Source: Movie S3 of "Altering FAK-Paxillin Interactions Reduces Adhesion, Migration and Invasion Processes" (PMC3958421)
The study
The authors use FAK-/- mouse embryonic fibroblasts, either without FAK or re-expressing GFP-tagged wild-type FAK or a GFP-tagged FAK carrying two point mutations (I936E and I998E) in its focal adhesion targeting domain, chosen to disrupt its two paxillin-binding sites. They compare adhesions, cell adhesion, migration and invasion between these cells.

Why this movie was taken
It is one of three matching movies (FAK-/-, wild-type FAK, mutant FAK) used to compare focal adhesion dynamics. This one shows the I936/I998 mutant. The cells also express CFP-paxillin, a focal adhesion marker. Confluent cells on fibronectin-coated coverslips were scratched with a pipette tip before imaging. Live TIRF microscopy (442 nm laser, 60x objective) shows fluorescence close to the coverslip. Single panel, grey scale; the contrast appears inverted, so darker should mean more CFP-paxillin (inferred from the frames, not stated). One image per min for 1 h; 60 frames. No clock or scale bar is visible in the frames supplied.

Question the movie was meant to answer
How do the paxillin-marked adhesions behave over one hour in different parts of the cell, and do they appear, change, disappear or stay as they are?

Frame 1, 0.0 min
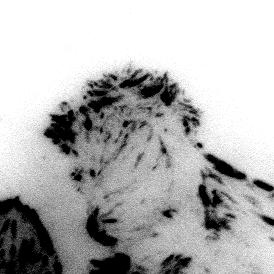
Fibroblasts grip fibronectin through focal adhesions, where clustered integrins connect to actin through proteins such as paxillin. In migrating fibroblasts generally, small adhesions form under the advancing lamellipodium; some dissolve, while others lengthen under actomyosin tension and must later be released. FAK, working with paxillin and Src, promotes that turnover, and FAK-null fibroblasts are known for large, persistent peripheral adhesions. Here the re-expressed FAK carries mutations meant to disrupt its paxillin-binding sites, so the test is whether it can still support turnover. CFP-paxillin reports where adhesions sit, not FAK itself or its activity.

At the start, one cell spreads a convex front into cell-free space, presumably the scratch. Its paxillin is concentrated in a crowded peripheral band, where small, faint streaks at the outermost rim, possibly young adhesions, lie just ahead of thick, elongated plaques and a dense cluster on one flank. Behind them, thin, weakly labelled streaks point inward, probably along stress fibres, and could be maturing or dissolving. Heavy plaques also line the rear flanks and neighbouring cells, though some cell boundaries are unclear. The cell therefore already holds adhesions of very different sizes, but a single frame cannot tell which are growing, shrinking or stable.

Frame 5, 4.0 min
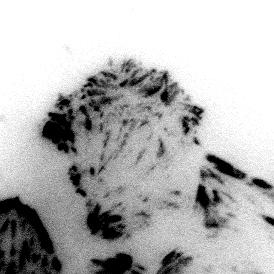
The cell is moving into the free space and remodelling its adhesions unevenly, quickly at the front and rear and little on the large flank cluster. As the tip advances steadily, new paxillin streaks build at its outermost rim, while the thick plaques just behind thin progressively and partly break into narrower pieces. An inner spot fades too. This fits assembly under the protrusion coupled to disassembly behind it, so some turnover persists despite the FAK mutations, though its rate relative to wild-type cannot be judged here. Bleaching may add to the fading, but not to the simultaneous growth elsewhere.

The large flank cluster persists and gains an adhesion on its forward side, and a chain of adhesions extends along the edge behind it. Farther back, a curved plaque loses its outer part and reorganises into inward-pointing fingers, so the rear attachment shifts forward as the tip advances, perhaps as paxillin assembles along actin bundles under tension. A nearby central patch disperses within about two minutes. The long bars beside the opposite flank, which probably belong to a neighbouring cell, hardly change, although their saturated signal could hide internal exchange of paxillin.

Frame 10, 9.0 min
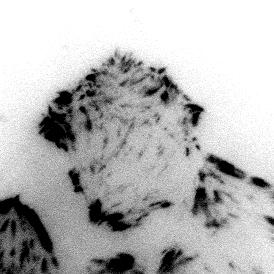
The cell carries itself forward while concentrating its paxillin into fewer, stronger anchor sites at the periphery and dissolving many adhesions behind them. At the front, the crowded streaks behind the rim fade over several minutes while the tip keeps advancing with small new adhesions. On both shoulders, neighbouring small adhesions enlarge or merge: the one ahead of the large flank cluster becomes a dense plaque, and a group on the opposite side condenses into a hooked corner. The notch between the large cluster and the tip fills in as new adhesions appear on its outer side, so this edge straightens by protruding. Actomyosin tension may reinforce the plaques there, but nothing here reports it.

At the rear, the inward-pointing fingers prove transient. They compact as the outer margin of this rear anchor moves forward almost as far as the tip has, so the cell is translocating and not only spreading. Scattered patches give way to a spot that extends into a thin line joining the cluster, probably along a contractile actin bundle. Small new adhesions also appear along the opposite flank behind the hooked corner. Central streaks weaken. The large flank cluster changes shape but persists, so turnover remains strongly local.

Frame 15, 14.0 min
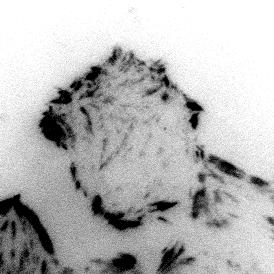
The cell keeps shifting paxillin into a few peripheral anchors while clearing adhesions behind them. Along the shoulder ahead of the large flank cluster, small adhesions enlarge into a row of dense plaques as this edge continues to move outward, and one tip streak thickens. On the opposite shoulder, the inner plaques shrink steadily and the hooked corner resolves into two compact adhesions. The tip still gains ground but more slowly, so adhesion growth here accompanies protrusion and has not replaced it.

The large cluster is not static: it loses paxillin from its inner side but keeps its outer core, so it is probably being trimmed rather than released. The flank adhesion behind it narrows into a thin chain, as if stretched along a tensed edge while disassembling. Behind the opposite shoulder, the small new spots gather into a close pair near the neighbour's bars. At the rear, the spot at the end of the thin line grows over about five minutes into a thick, elongated plaque, consistent with tension-driven maturation.

The neighbouring fan and long bars also dim; bleaching may contribute, but local growth elsewhere shows real redistribution.

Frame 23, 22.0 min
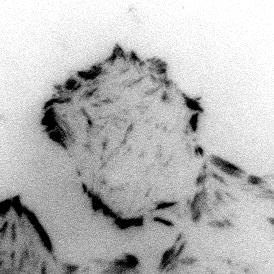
The cell releases one weak side anchor, gathers its adhesions into a reinforced rear margin and moves its protrusion from the tip to one shoulder. Between about 15 and 17 min, the stretched chain behind the large flank cluster loses most of its paxillin and the edge there draws inward, so adhesion loss and local retraction are closely coupled. Afterward, the separate rear plaques extend and join into a nearly continuous band. Paxillin is probably being recruited, or adhesions are sliding, as tension shifts onto the remaining attachments.

The flank cluster keeps narrowing, mainly by losing inner material, which supports trimming, while the plaque ahead of it thins into a curved strip. The two plaques farther forward persist but shift outward with the shoulder edge, gaining paxillin on their outer side, so protrusion continues there while the tip sharpens with little advance. The opposite shoulder's inner plaques keep fading as its outer corner pair holds.

The thick plaque that matured at the rear now shrinks while a newer one beside it strengthens, so maturation there did not ensure persistence. These mutant-FAK cells can still disassemble large adhesions, but selectively.

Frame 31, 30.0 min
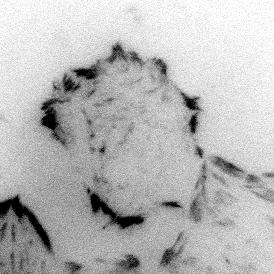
The cell now dismantles part of its largest flank anchor while still pushing out the shoulder just ahead of it. The cluster's rear half thins to a faint line, mostly after about 25 min, while its outer core stays dense. Trimming has thus become partial release, although paxillin loss alone does not prove that integrins have let go. The outer boundary of this weakening half moves inward, so the flank edge is probably drawing in there. From about 26 min a new paxillin spot condenses well inside it, in line with small puncta and on one of the thin streaks seen earlier. Tension may be shifting onto an inner actin bundle there.

At the rear, one of the paired plaques disappears by about 27 min. Its partner dims, then strengthens at its outer end while losing its inner end, so it shifts by unequal assembly and disassembly or by sliding. The main rear band and the opposite shoulder's pair persist.

At the front, one corner condenses into a compact streak. The tip dims and barely advances, whereas the shoulder ahead of the large cluster continues to edge outward with its plaques. Bleaching may contribute to the wider dimming, including in neighbouring cells.

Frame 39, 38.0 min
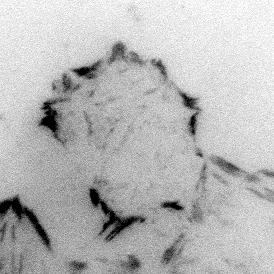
The cell is now building adhesion outward from its rear anchor. From about 31 min the thick rear plaque narrows and frays as short prongs grow from its outer side, and by 38 min these are long, nearly parallel fingers pointing away from the cell body. Inward sliding would not give this direction, so paxillin is probably assembling at the fingers' outer ends beneath a small rear protrusion, with actin bundles aligning them. The cell margin is not visible, and an overlapping neighbour could contribute. The separate plaque beside this band also thickens, so the rear is being reinforced rather than released.

The inner spot fades within a few minutes, flickers weakly and is nearly gone by 38 min, which weakens the earlier idea that it was taking over tension. The large flank cluster keeps its dense core, while the small adhesions just ahead of it fade. The opposite shoulder's pair holds, and the tip stays dim without advancing.

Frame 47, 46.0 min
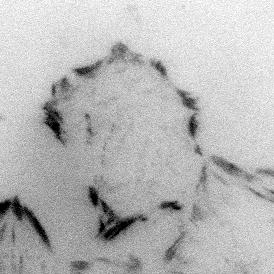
The cell is now remodelling even the dense core of its large flank cluster. Until about 42 min the core holds, then its outward spike loses paxillin and the plaque becomes looser and patchy, with its outer boundary displaced inward by 46 min. Some signal spreads inward of the old core while the streak at its forward end fades, so sliding under tension or a slight edge retraction probably accompanies disassembly. The earlier dense core was therefore long-lived but not fixed. Well inside this flank, a thin streak that has lasted since the start, when it was a thick adhesion, briefly strengthens and resolves into two linked spots, perhaps where paxillin collects along a tensed actin bundle.

At the rear, outward growth slows: the longest parallel fingers fill in and join into one thick bar by about 43 min, which still creeps outward a little, while a shorter finger remains as a side branch and the junction on their inner side loosens. Reinforcement now outweighs extension.

The front shoulder plaque thins and the edge just behind it draws back slightly, and the tip keeps dimming without advancing. The opposite shoulder's pair dims but stays in place; bleaching may contribute there.

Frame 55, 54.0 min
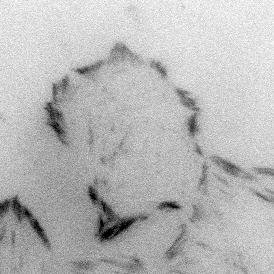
The cell has settled into slow trimming: its peripheral anchors stay in place while most lose paxillin gradually. The large flank cluster thins into a narrower, patchy plaque, and its outer margin draws slightly farther inward, continuing the disassembly with sliding or slight edge retraction begun earlier. Just ahead of it, the weak adhesions sharpen into short parallel streaks, so local rearrangement continues.

Under the cell body, the two linked spots fade to a faint thread by about 50 min, while another weak streak becomes visible deeper inside. Both lie along lines that carried streaks early in the recording, so these are probably recurrent, weakly loaded contacts along persistent actin bundles and not newly made adhesions. Neither becomes a strong replacement anchor.

The rear bar and its branches hold their layout, and the bar keeps its signal while other adhesions fade, so it is now the strongest anchor; the separate oval plaque beside it narrows. The front shoulder plaque also thins, and the tip becomes diffuse without advancing. Similar dimming in neighbouring cells points to bleaching, so fading without a change in shape, as in the opposite shoulder's pair, is weak evidence for disassembly.

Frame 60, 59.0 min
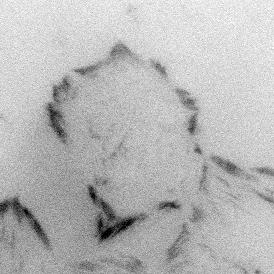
The cell ends the hour by redistributing paxillin within established anchors rather than building a new front. The large flank cluster keeps narrowing as its ragged outer side smooths, while the short streaks just ahead of it thicken into a compact group by about 57 min. Neighbouring adhesions on one edge therefore still follow opposite courses, which uniform bleaching cannot explain. The front shoulder plaque fades further. The tip's diffuse signal gathers into a narrow arc without advancing, perhaps along a tensed, stalled edge.

Under the cell body, the first faint thread breaks up and the deeper streak persists weakly, still without maturing. The rear bar stays put, but its inner junction opens slightly, suggesting minor loosening.

Over the hour, this mutant-FAK cell has formed, reshaped and dissolved adhesions, yet several peripheral anchors, including the opposite shoulder's pair, outlasted most of the recording. Turnover is thus local rather than absent; whether it is slower than with wild-type FAK needs the matching movies.

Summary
Fibroblasts move by assembling integrin adhesions beneath a protruding edge, tensing them through actomyosin and dissolving or releasing older ones; FAK normally promotes this turnover, and its loss stabilises adhesions [PMC3409539]. CFP-paxillin shows where adhesions sit, not FAK activity or integrin bonds. This cell, whose re-expressed FAK carries mutations meant to weaken paxillin binding, began with a crowded front. Over the first 14 min the tip advanced by about a tenth of the cell's length with small new adhesions, while many behind it dissolved and the rear anchor shifted forward almost as far. Protrusion then passed to one shoulder, which edged outward until about 30 min, as paxillin became confined to peripheral anchors. A flank chain was lost at 15–17 min as the edge drew inward, and the rear half of the large flank cluster faded mostly after 25 min. Between 30 and 43 min the rear band grew outward fingers that largely joined into a thick bar. From 46 to 59 min most anchors stayed in place but thinned or dimmed, partly through bleaching, while the rear bar held and a small flank group strengthened. Tension probably contributed to this consolidation but is not reported here.

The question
The movie answers partly. Adhesions appear, change, disappear and persist, depending on location. At the front, small adhesions appear and inner plaques disappear (0–14 min). Under the cell body most streaks weaken, but a few recur or linger faintly along the same lines for most of the hour. On the large flank, adhesions merge, shrink and are partly lost (9, 30, 46, 59 min). At the rear, plaques join, extend and form a bar (30–46 min). The opposite shoulder's pair, formed by about 14 min, stays in place to 59 min. Turnover is therefore present but uneven, and it slows: patterns 10 min apart correlate at about 0.6 in the first half hour and 0.87 in the second. The matching cells give about 0.8 throughout with wild-type FAK and 0.4–0.5 without FAK. This measure includes cell movement and compares single cells, so it neither shows nor excludes impaired turnover; bleaching-corrected adhesion lifetimes from several cells are needed. Saturation also hides early exchange in dense plaques.

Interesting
1. The rear band extends fingers away from the cell body, then consolidates (30–46 min), although this margin had moved forward during the first 14 min. The cell may be protruding at its rear, suggesting unstable polarity. The growth is clear; its cause is uncertain, and a neighbour could contribute. Imaging membrane and actin together, with one cell labelled differently, would test this.

2. The flank cluster loses its inner material first, then part of its length, while an outer core persists to about 42 min. Disassembly may be regulated within one adhesion, perhaps by local tension or microtubule targeting. I am fairly sure of the pattern, not the mechanism. Tension sensors, microtubule imaging and paxillin FRAP could separate these.

3. Advance passes from the tip to one shoulder, ends at about 30 min, and adhesion remodelling then slows. Contractility may be overtaking protrusion, or the 442 nm light may be harming the cell; this recording fades more than the two matching ones. The slowing is clear, the cause unknown. Lower light dose, mild myosin inhibition and matched wild-type FAK cells would help.

